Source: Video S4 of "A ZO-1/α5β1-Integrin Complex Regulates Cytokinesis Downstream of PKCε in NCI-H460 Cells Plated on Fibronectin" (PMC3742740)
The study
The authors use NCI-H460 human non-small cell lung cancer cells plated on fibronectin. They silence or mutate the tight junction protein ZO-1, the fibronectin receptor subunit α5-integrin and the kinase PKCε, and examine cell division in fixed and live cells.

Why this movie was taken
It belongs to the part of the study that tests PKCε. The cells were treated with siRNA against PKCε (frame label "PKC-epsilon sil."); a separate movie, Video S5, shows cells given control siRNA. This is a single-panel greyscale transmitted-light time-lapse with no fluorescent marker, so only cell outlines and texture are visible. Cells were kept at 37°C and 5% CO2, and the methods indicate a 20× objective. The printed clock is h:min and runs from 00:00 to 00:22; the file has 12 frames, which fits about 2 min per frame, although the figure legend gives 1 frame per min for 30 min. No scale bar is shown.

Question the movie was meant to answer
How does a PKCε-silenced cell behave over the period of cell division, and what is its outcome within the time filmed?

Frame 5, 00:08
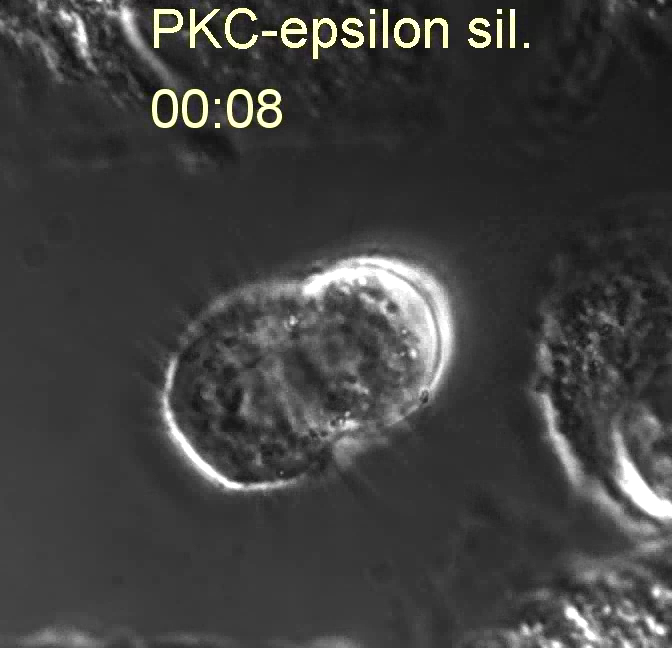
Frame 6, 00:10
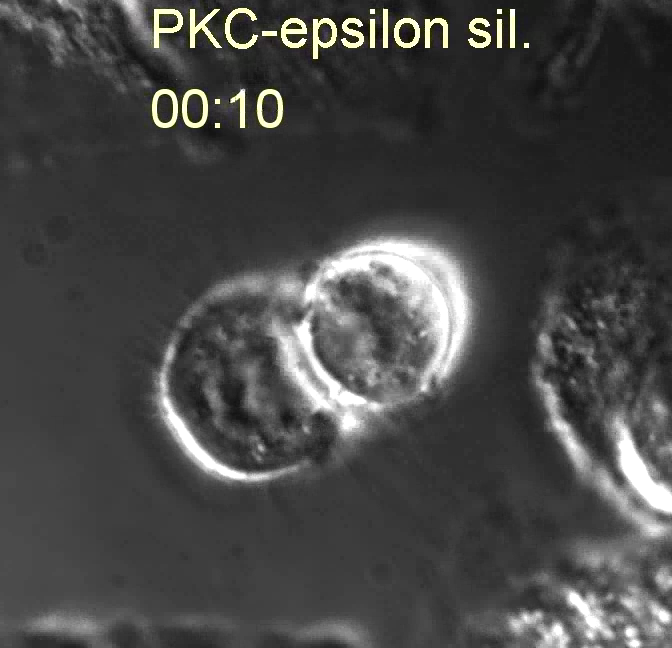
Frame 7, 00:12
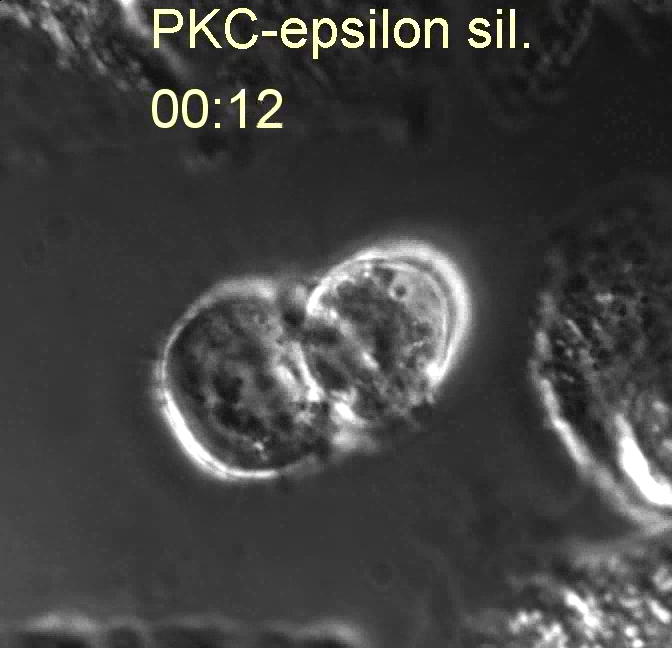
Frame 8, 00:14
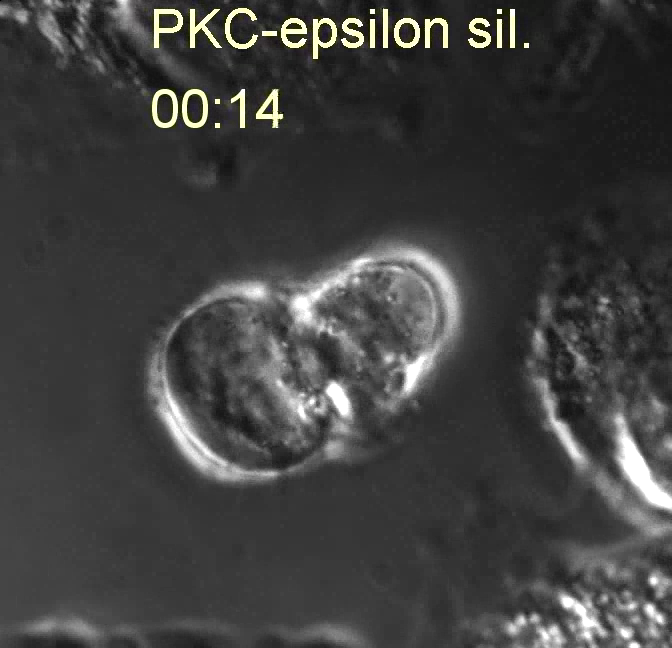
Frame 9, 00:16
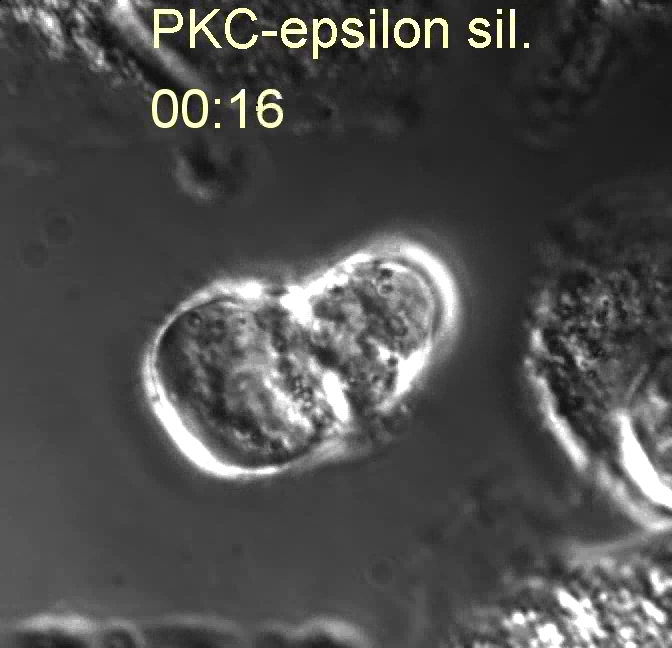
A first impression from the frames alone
A cleft that looks complete at 00:10 breaks up within about 2 min, without the poles coming back together. Frames: a continuous bright cleft spans the cell at 00:10, breaks into pieces at 00:12 and shrinks to a short bar by one notch at 00:14, while both notches persist and the poles stay about as far apart. Knowledge: regression after failed cytokinesis usually means loss of the furrow and rejoining of the lobes, and PKCε is best known for a later step at the midbody. Inference: the ring may have slackened or lost its membrane anchorage at deep ingression, before any abscission step, which would be earlier than the known PKCε role. The companion control cell kept its cleft according to the notes, but this is one cell per condition and knockdown is unverified.

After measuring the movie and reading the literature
Cleft of one dividing cell breaks up midway
In one lung cancer cell treated to remove PKCε, a bright line between its two halves breaks within about four minutes and only partly returns, leaving a wider gap than in the one control cell, but this single-plane view cannot tell whether the division ring reopened or had never closed.

What could not be tested comes first: there is one PKCε-silenced cell and one comparable control, no z-stack and no ring marker. Ring behaviour and the role of PKCε are therefore untested.

A dividing cell pinches at its middle until the daughters are joined by a thin bridge. Here a bright line spans the cleavage plane at 00:10 and breaks. Relative to the cell's own lobes, its coverage goes from 0.10 at 00:08 to 1.00 at 00:10, 0.86 at 00:12 and 0.51 at 00:14. Neighbours barely move between 00:10 and 00:12, so the first break is not a stage jump; focus may contribute at 00:14. The poles do not come together: 288 px at 00:10, 302-309 px afterwards. The first reader's observation holds, with one correction: the line partly returns, to 0.68-0.77 by 00:16-00:22, and the gap narrows from 49 to 23-32 px.

I first concluded that the control did the same. That relied on normalising to a crowded field. With own-lobe normalisation the control dims somewhat but keeps coverage at 0.77 or more, with a gap of at most 15 px in 15 of 15 frames from 00:08. That gap is a narrow dark structure, probably the bridge. The PKCε gap is wider in 5 of 5 frames from 00:14. The difference is real between these two cells, but frames of one cell are not independent, and lobe texture alone scores up to 0.41 in the PKCε cell.

Whether the ring slackened is open. Brightfield brightness reflects edge steepness and height, not ring diameter, so the line at 00:10 does not prove closure. The right lobe is rounded then and reshapes afterwards. I favour an uneven or incompletely closed furrow seen in projection (about 55%), over true partial reopening (about 30%). Held notches, steady poles, the partial return and the outlined lobe in Fig. 4C's '24 min' panel speak against progressive regression. That panel matches no released frame and its clock is uncertain.

The source paper reports frequent aberrant separation ending in fusion or death after PKCε silencing, cites collapse of PKCε-null daughters and proposes several stages of action. Fig. 4C omits this interval, Fig. 5 models a furrow lifted off the matrix, and Fig. S1C supports knockdown in the population. Later papers place PKCε at the abscission checkpoint and at switching RhoA off at the midbody. What is left as new is the timing and form of the break in 1 of 1 cells: a small detail of a known outcome.

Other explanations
1. True partial reopening after deep ingression, then stalling (about 30%). For: full-width strong edge at 00:10, gap at 00:12-00:14 wider than control in 5 of 5 later frames, continuous texture across it; the paper reports fusion. Against: partial return of the bar, notches held, poles not converging, outlined lobe in '24 min'; closure at 00:10 is not proven.
2. Normal halo fading plus a normal bridge (about 10%). This was my first reading. For: with whole-field normalisation the control seems to fade as much (coverage 0.96 to 0.39-0.48). Against: with own-lobe normalisation it does not, and the control field is crowded, so the first normalisation was misleading.
3. Focus or stage artefact (about 5%). For: jump at 00:08, focus change at 00:14. Against: stable neighbours 00:10-00:12; gap persists in later sharp frames.

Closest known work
Nearest: PMC3742740 (opened; source). Same cell; reports aberrant separation and fusion, cites collapse of daughters. Left as new: only the timing and form of the cleft break-up in 1 cell.
PMC5192180 (opened, passages): PKCε-Aurora B abscission checkpoint; failure gives binucleate cells. A later step.
PMC11853137 (opened, passages): PKCε/PKD3; says PKCε switches RhoA off at the midbody, and PKD3 loss prolongs RhoA activity. Not early slackening.
PMC4949487 (opened, passages): adhesion makes the furrow ingress less from the bottom and tilts the spindle in HeLa cells; supports the projection reading, no PKCε.
PMC8238520, PMC7070073: abstracts only. The original PKCε-complex cytokinesis paper was not found.

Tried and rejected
My first conclusion, that the control does the same, came from normalising to the whole field; the own-lobe and null-window test went against it and I dropped it. Still against a large difference: with the first method's 2.2x threshold gaps were similar (PKCε up to 23 px, control up to 19 in the crisp phase). Already in a check the ridge score went against my first reading: 0.76-0.93 in the control after 00:10 versus 0.33-0.68 in the PKCε cell.
Hessian ridge coverage and automatic waist width picked edges of the wrong orientation and followed the halo; discarded. The path trace passes its check: control 0.00 before and 1.00 after the visible cleft. The figure file was not located in the sandbox, so Fig. 4C was matched by eye.

